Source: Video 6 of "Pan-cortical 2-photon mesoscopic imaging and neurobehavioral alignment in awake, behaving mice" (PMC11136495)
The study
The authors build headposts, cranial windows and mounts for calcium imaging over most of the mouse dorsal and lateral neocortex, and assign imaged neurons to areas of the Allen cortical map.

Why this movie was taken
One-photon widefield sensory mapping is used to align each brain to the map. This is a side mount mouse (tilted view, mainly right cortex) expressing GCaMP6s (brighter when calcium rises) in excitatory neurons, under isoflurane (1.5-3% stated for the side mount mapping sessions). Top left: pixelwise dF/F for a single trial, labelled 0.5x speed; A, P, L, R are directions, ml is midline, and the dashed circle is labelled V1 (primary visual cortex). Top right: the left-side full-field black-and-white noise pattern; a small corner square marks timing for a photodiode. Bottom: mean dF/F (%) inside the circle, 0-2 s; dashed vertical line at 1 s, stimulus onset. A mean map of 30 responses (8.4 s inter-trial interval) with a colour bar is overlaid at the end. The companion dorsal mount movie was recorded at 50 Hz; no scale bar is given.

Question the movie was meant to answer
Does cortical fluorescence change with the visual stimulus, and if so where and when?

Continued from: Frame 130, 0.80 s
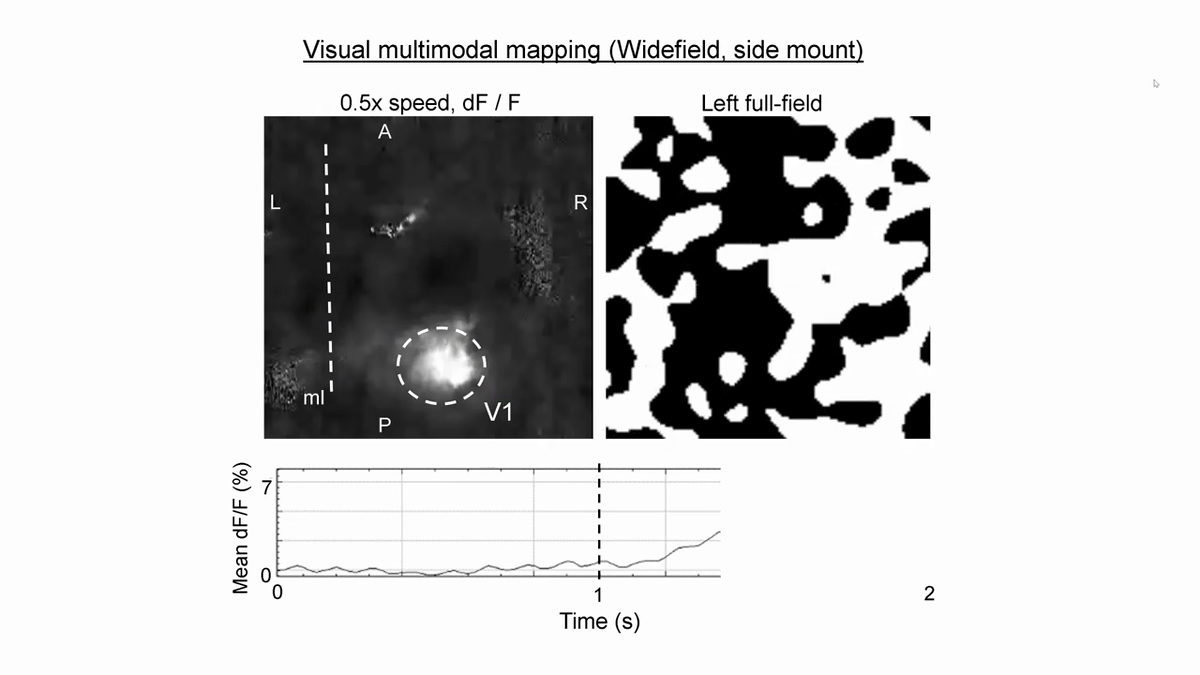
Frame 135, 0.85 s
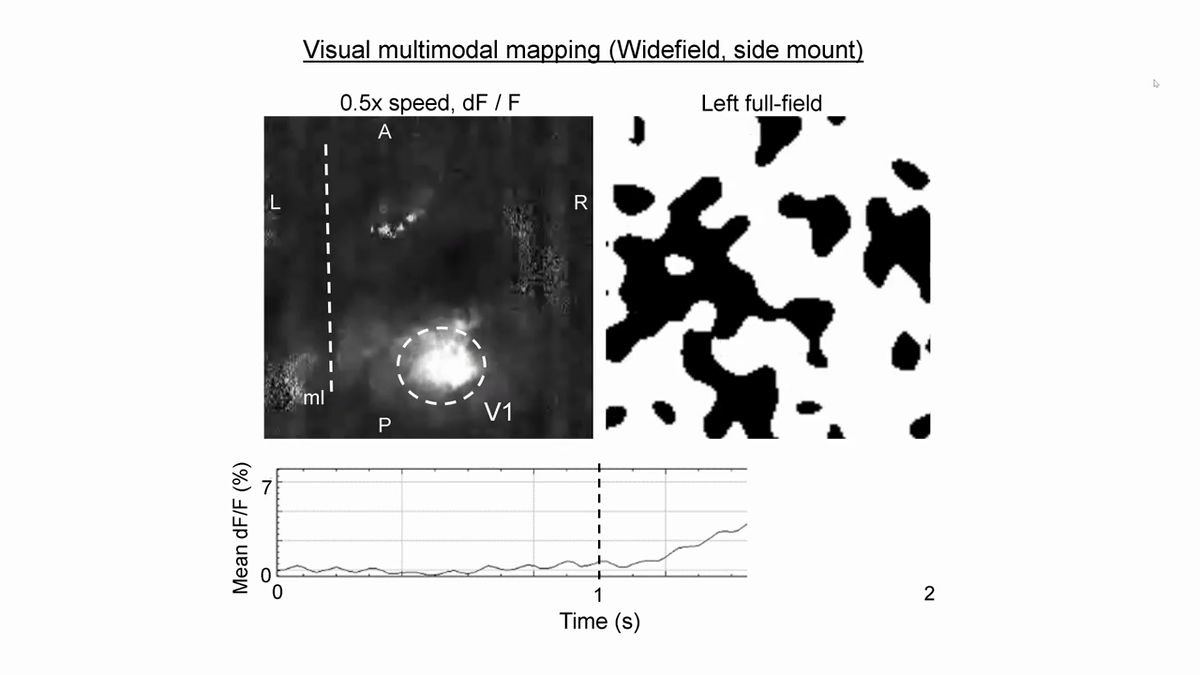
V1 excitatory neurons keep accumulating calcium about 0.4-0.45 s after onset, and the response is becoming less confined to V1. Mean dF/F pauses near 3.5% from about 1.39 to 1.42 s, then climbs to roughly 4%. This pause follows the one near 1.29 s by about one heartbeat-like period, and the anterior site dims during it and rebrightens with the climb. That supports a pulse riding on a sustained neural rise, with the changing noise pattern still driving V1.

The patch at V1's anterolateral edge stays visible while the anterior site is dim, then grows more distinct, so the shared pulse alone is now a weaker explanation. Small uneven patches also strengthen medial to V1, toward the midline. Lateral and medial higher visual areas receive V1 axons in mice, so these neurons are probably being recruited, although scattered light and the returning pulse still contribute. Stimulus-driven blood flow could soon begin to distort the signal too.

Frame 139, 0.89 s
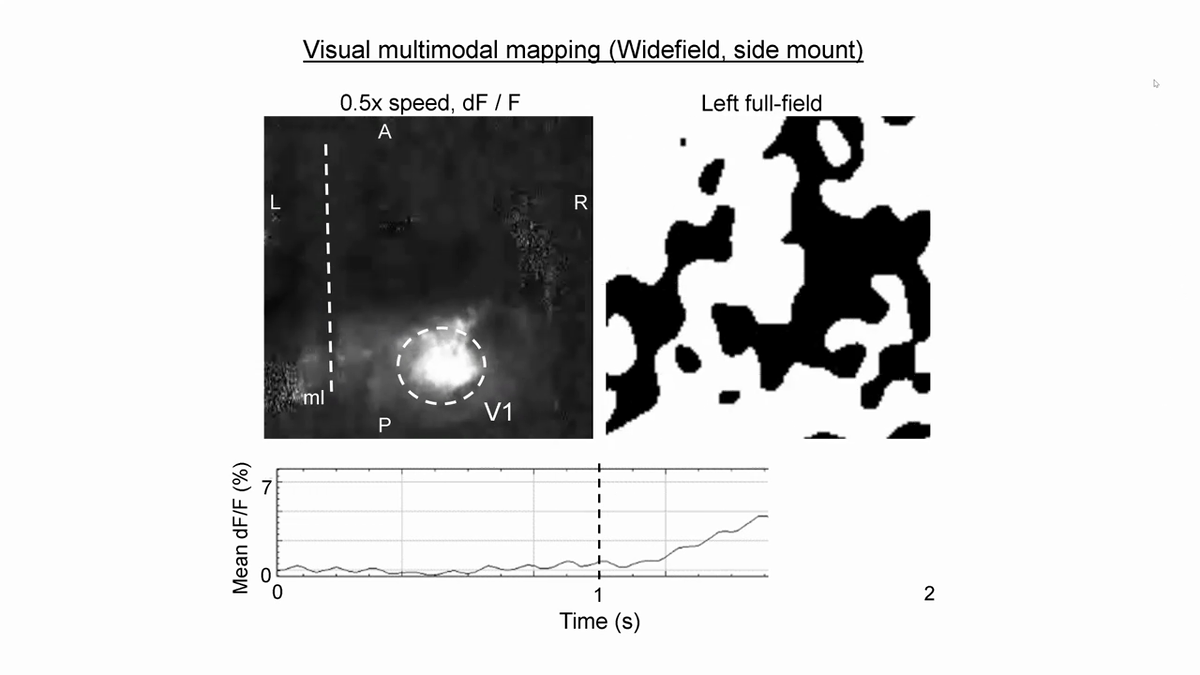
V1 excitatory neurons carry still more calcium about 0.45-0.53 s after onset, and visual cortex around them now appears to be active too. Mean dF/F in the circle climbs from about 4% to 4.7%, then flattens from roughly 1.49 s. This third pause comes one heartbeat-like period after the second, and the anterior site goes dark as it begins, so the falling pulse is probably masking a continued rise. Reduced firing through adaptation or inhibition could also contribute.

The pulse's fall also tests the spread. While the anterior site and lateral speckles dim, most of the anterolateral patch and a smooth haze reaching medially toward the midline lose little brightness, and both stay well above their level in the previous trough. That strengthens the case for V1 axons recruiting higher visual areas, perhaps including retrosplenial cortex near the midline, since the pulse cannot explain it. Scattered light from V1 probably adds to the haze close to the circle, but accounts less well for the separate medial patches.

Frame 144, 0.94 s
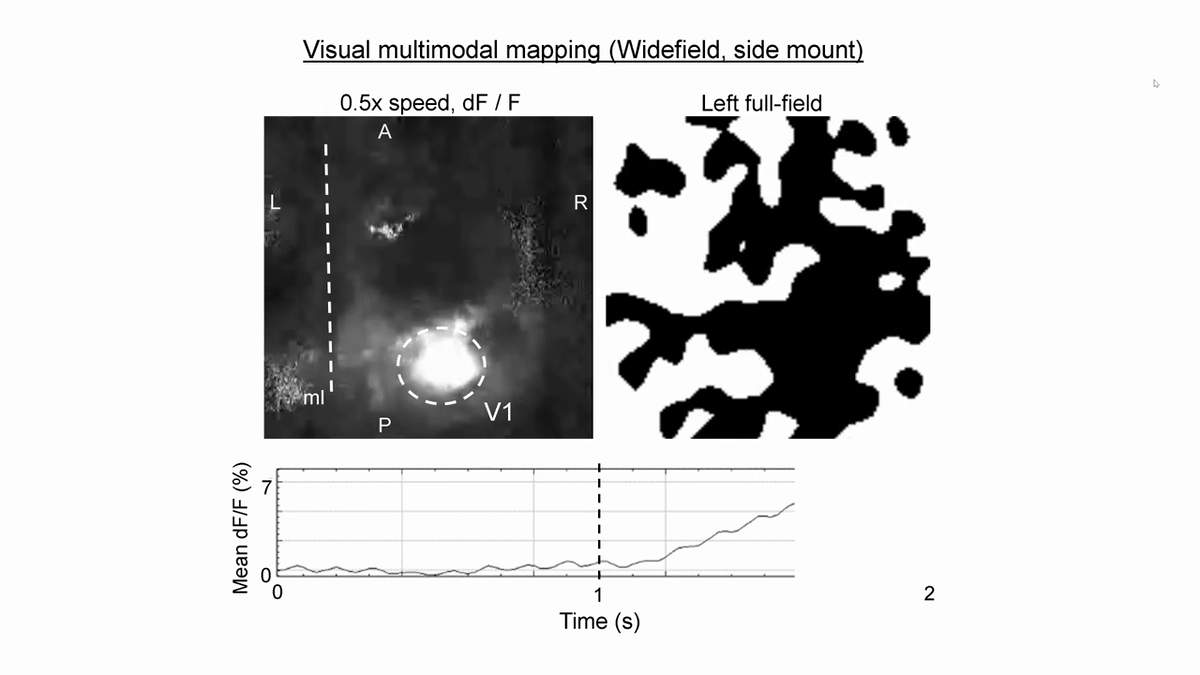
V1 excitatory neurons are still accumulating calcium about 0.53-0.6 s after onset. Mean dF/F in the circle stays flat until roughly 1.53 s, then climbs from about 4.7% to 5.5%. The anterior site turns from dark to bright with this climb, as in earlier beats, so the pause was probably the falling pulse, and adaptation or inhibition had not ended the response. The noise pattern changes extensively meanwhile, with black regions merging, so V1 neurons probably keep receiving fresh ON and OFF drive. The bright core now looks saturated in the display, so the trace is the better guide to its strength.

Cortex between V1 and the midline brightens over a wider, more anterior area, and the anterolateral patch persists. Medial and lateral higher visual areas probably continue to be recruited, but this latest spread coincides with the rising pulse, so it is weaker evidence than the haze that survived the previous trough. Any stimulus-driven increase in blood volume would usually absorb light and lower fluorescence, so it is unlikely to explain the rise.

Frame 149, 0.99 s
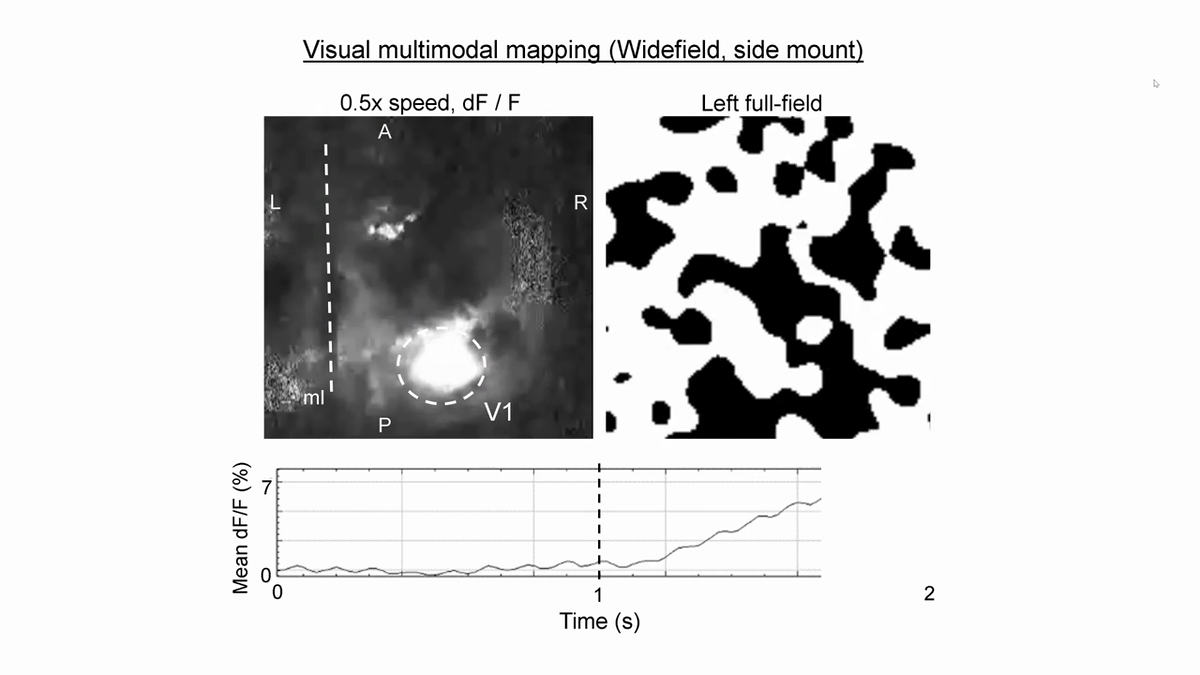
V1 excitatory neurons remain strongly active about 0.6-0.68 s after onset, but their calcium rise is probably slowing. Mean dF/F crests near 5.6%, dips very slightly around 1.63-1.65 s, then climbs to about 5.9%. Earlier falling beats only flattened the trace, so this small dip suggests the underlying gain per beat has shrunk. GCaMP6s signal levels off when calcium clearance catches up with entry, and adaptation or inhibition may also trim firing even though the noise pattern keeps changing. Early blood-volume absorption could contribute, and one beat is weak evidence.

The anterior site goes dark as V1 pauses, then rebrightens as V1's glow resumes growing, as it did on earlier beats. That supports one pulse shared across cortex and laid over V1's steeper rise.

Around V1, the anterolateral patch broadens into a band joined to the bright core, and the medial haze strengthens and reaches farther forward. Neurons in lateral and medial higher visual areas are probably increasingly recruited, with scattered light and the returning pulse adding to it.

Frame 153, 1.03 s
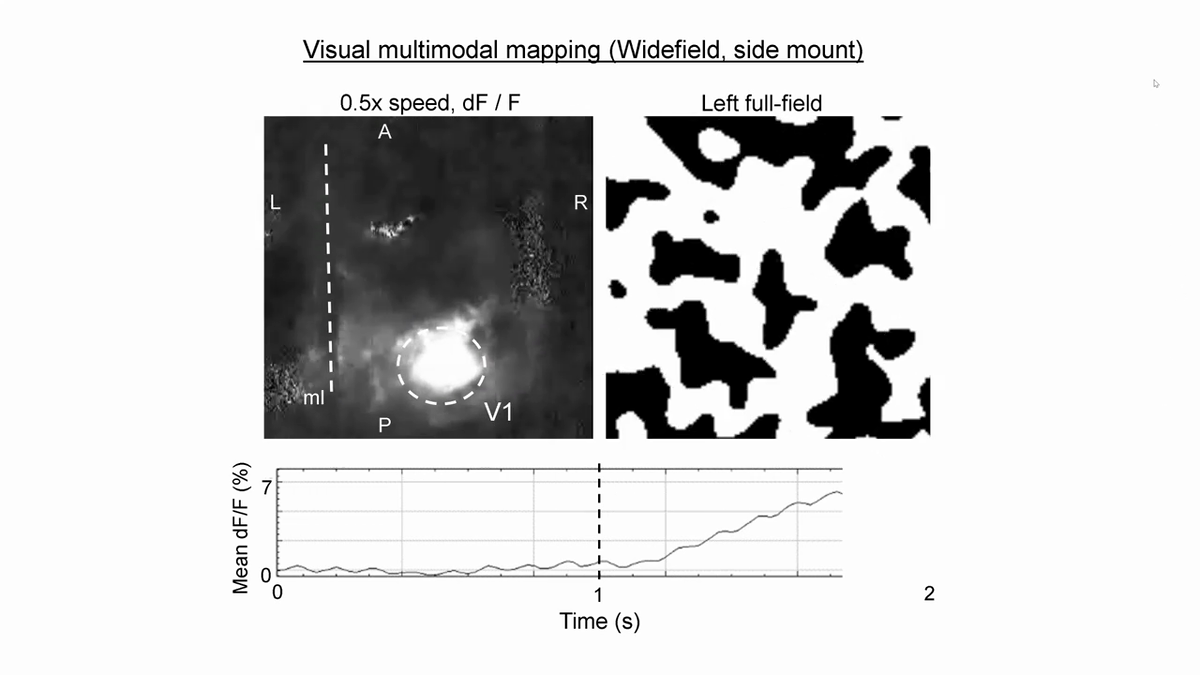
V1 excitatory neurons gain a little more calcium about 0.67-0.74 s after onset, but the rise keeps slowing. Mean dF/F climbs from about 5.9% to a crest near 6.4% at roughly 1.72 s, then turns down slightly. That is about 0.8% above the previous crest, compared with roughly 1.2% per beat earlier, so the slowing no longer rests on one beat. Entry and clearance of calcium are probably coming closer to balance while the changing noise still drives V1. Adaptation, inhibition or early blood-volume absorption could add to it, and the final downturn fits another falling pulse better than the end of the response.

The anterior site and much of the surrounding cortex darken around this crest. The medial haze loses some of its forward reach, so part of the expansion I described last time was probably pulse-related. The anterolateral band and the haze nearer V1 persist, which still favours recruited higher visual areas, with scattered light contributing close to V1.

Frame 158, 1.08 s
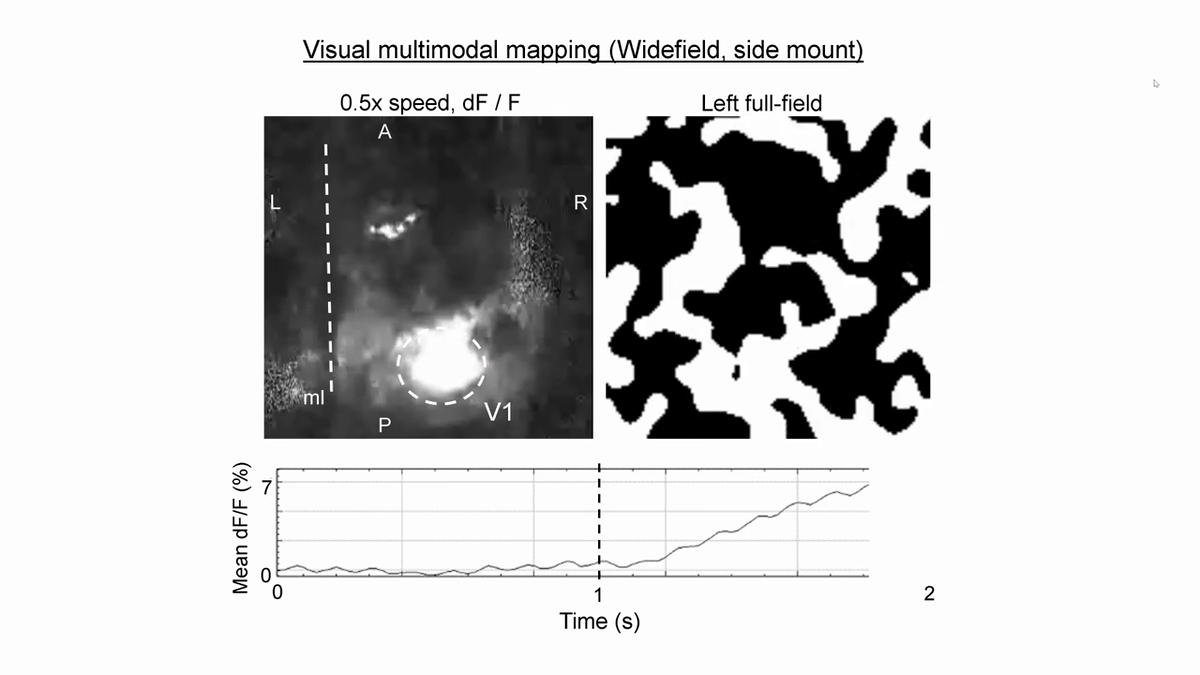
V1 excitatory neurons resume gaining calcium about 0.75-0.84 s after onset. Mean dF/F in the circle dips only to about 6.2-6.4% near 1.76 s, then climbs to roughly 7%, the highest value yet. That recovery confirms that the last downturn was a falling pulse and not the end of the response. The trough sits about 0.7-0.8% above the one near 1.63-1.65 s, matching the recent crest-to-crest gain, so the rise is slower than earlier but has not reached a plateau. The noise pattern is still reorganizing extensively and probably keeps driving new ON and OFF spikes.

The haze near the midline rebrightens together with V1 and the anterior site, so that rebound is probably the pulse. At its brightest it is no stronger than on the previous beat, although V1 has gained calcium and the anterolateral band has brightened. In widefield imaging, light from deep cortex can spread 3-4 mm (PMC7647397), but light scattered from V1 should keep rising with V1. The near-midline signal therefore probably includes local activity in medial visual or retrosplenial cortex that has stopped growing, through adaptation or inhibition, or that blood-volume absorption now masks.

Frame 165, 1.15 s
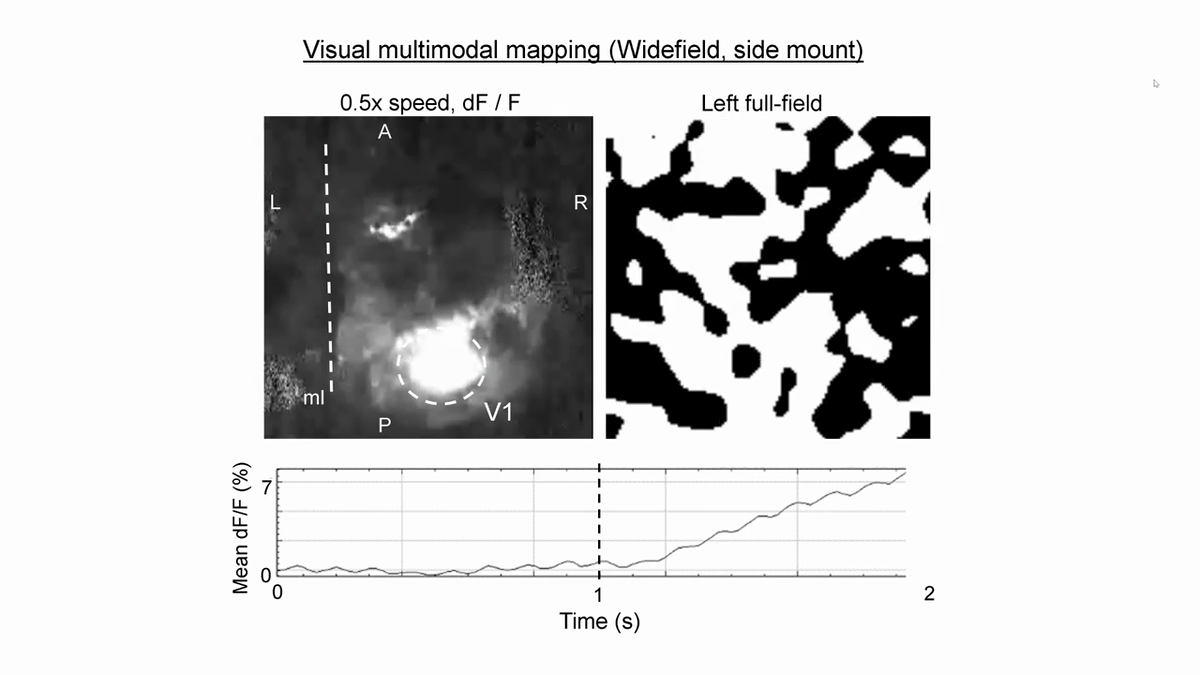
V1 excitatory neurons keep gaining calcium about 0.82-0.93 s after onset, with no sign yet of a plateau. Mean dF/F in the circle crests just above 7% near 1.85 s, pauses with barely any dip, then climbs to roughly 8%. Crest-to-crest gain is still about 0.8%, so the earlier slowing has not deepened. The noise pattern reorganizes extensively, probably renewing ON and OFF spikes fast enough for calcium entry to outpace clearance. Any blood-volume absorption has not reversed the signal, though it could be trimming it.

The anterior site fades around the pause and rebrightens with the climb, as in earlier beats. The haze near the midline follows that pulse but makes no net gain, so the medial spread appears to have levelled off while V1 still climbs. The anterolateral band does strengthen and extends farther laterally, past a small area beside V1 that stays darker. Light scattered evenly from V1 should not skip that area, so recruited lateral visual areas remain likely, although a vessel could also create the gap. The final brightening of the band partly coincides with the rising pulse.

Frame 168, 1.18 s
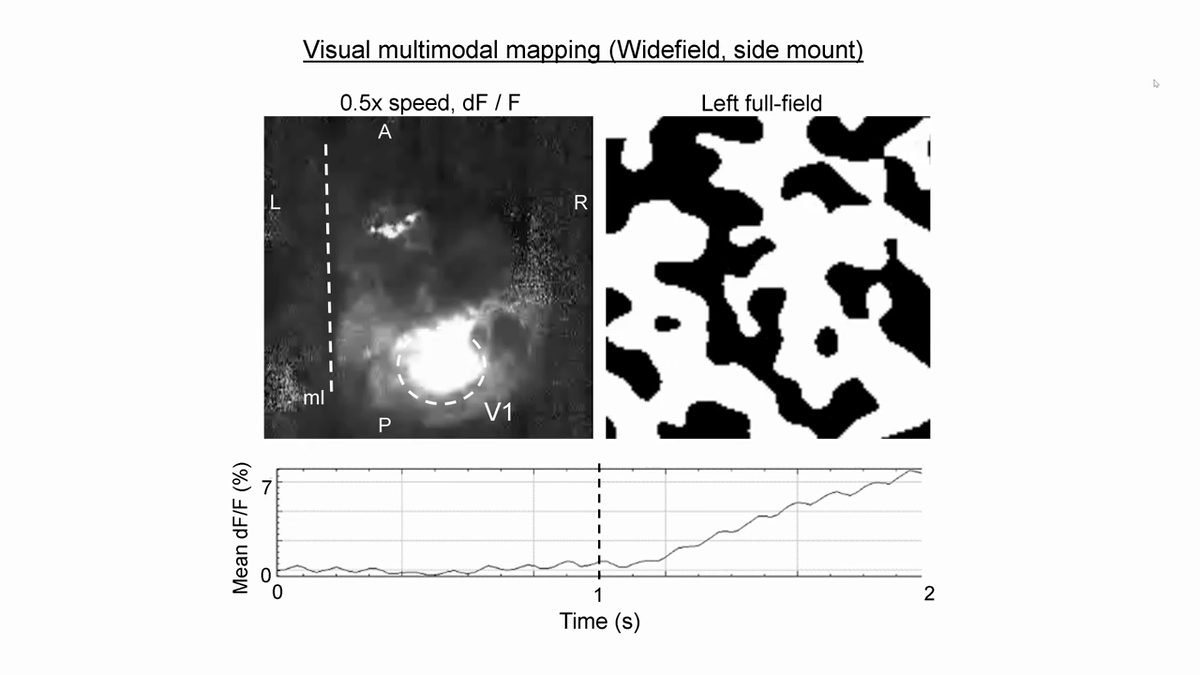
V1 excitatory neurons hold their high calcium as the trace reaches its end, nearly 1 s after stimulus onset. Mean dF/F in the circle crests a little above 8% near 1.95 s, then turns down very slightly. The crest comes about one heartbeat-like period after the last and stands roughly 1% higher, so the downturn is probably another falling pulse. With the noise pattern still reorganizing, continued ON and OFF spiking probably keeps calcium entry ahead of clearance. No plateau or decay has been seen in V1, so this trial cannot give the response's peak or duration.

Cortex nearest the midline dims slightly as the crest passes, to about the same level as in the last two troughs, so its signal has still not grown with V1's. The lateral band persists and curves around the darker area beside V1. Recruited lateral visual areas still fit, but that area has brightened only slightly and could be a vessel or a poorly responsive zone. Anterior cortex stays dark apart from the bright site, so sustained activation remains mainly in visual cortex.

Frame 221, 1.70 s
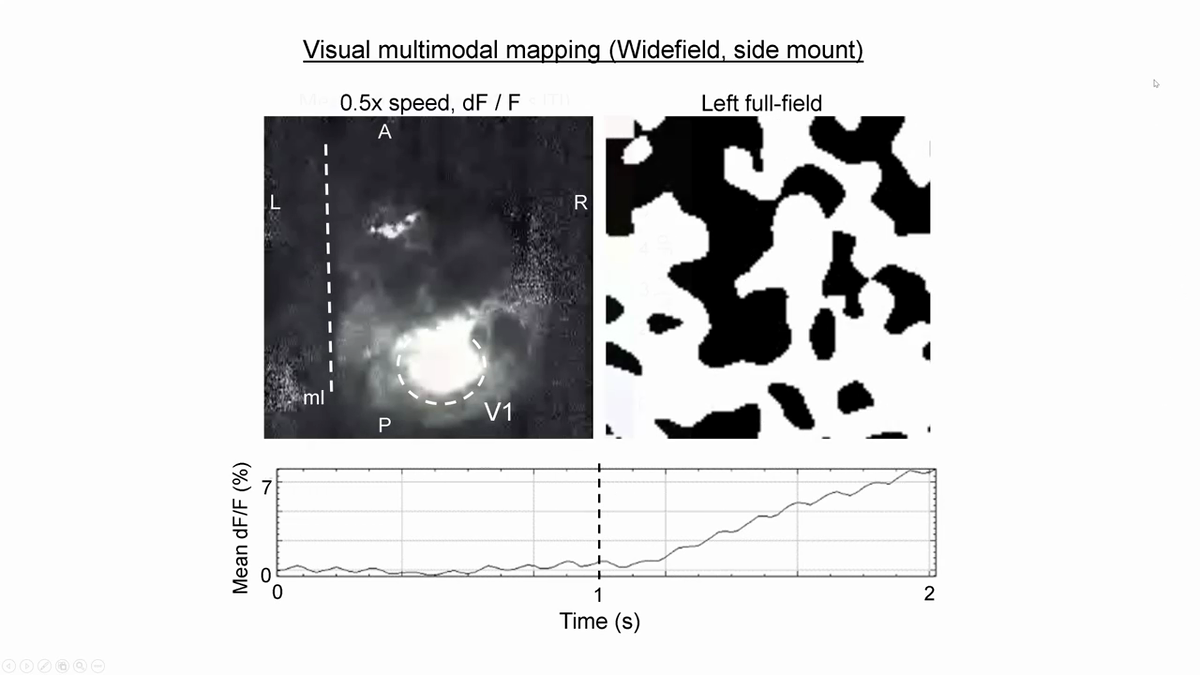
V1 excitatory neurons are still at high calcium when this trial's data end, about 1 s after onset. Mean dF/F in the circle slips only slightly from its crest near 1.95 s, then levels off with a hint of an upturn at about 8%. A dip this small and short fits another falling pulse and not the start of decay, while the noise pattern reorganizes once more and probably keeps driving spikes.

After that the map, pattern and trace all stop changing because playback holds its last frame, so the steadiness is not a physiological plateau. The faint change in the glow around V1 is probably the mean map starting to fade in, not spreading activity.

The 30-response average should weaken heartbeat ripple and spontaneous buildup that are not locked to the stimulus. Activity that survives in V1, the lateral band or the medial haze would be more securely visual, although averaging cannot remove scattered light or stimulus-locked blood flow.

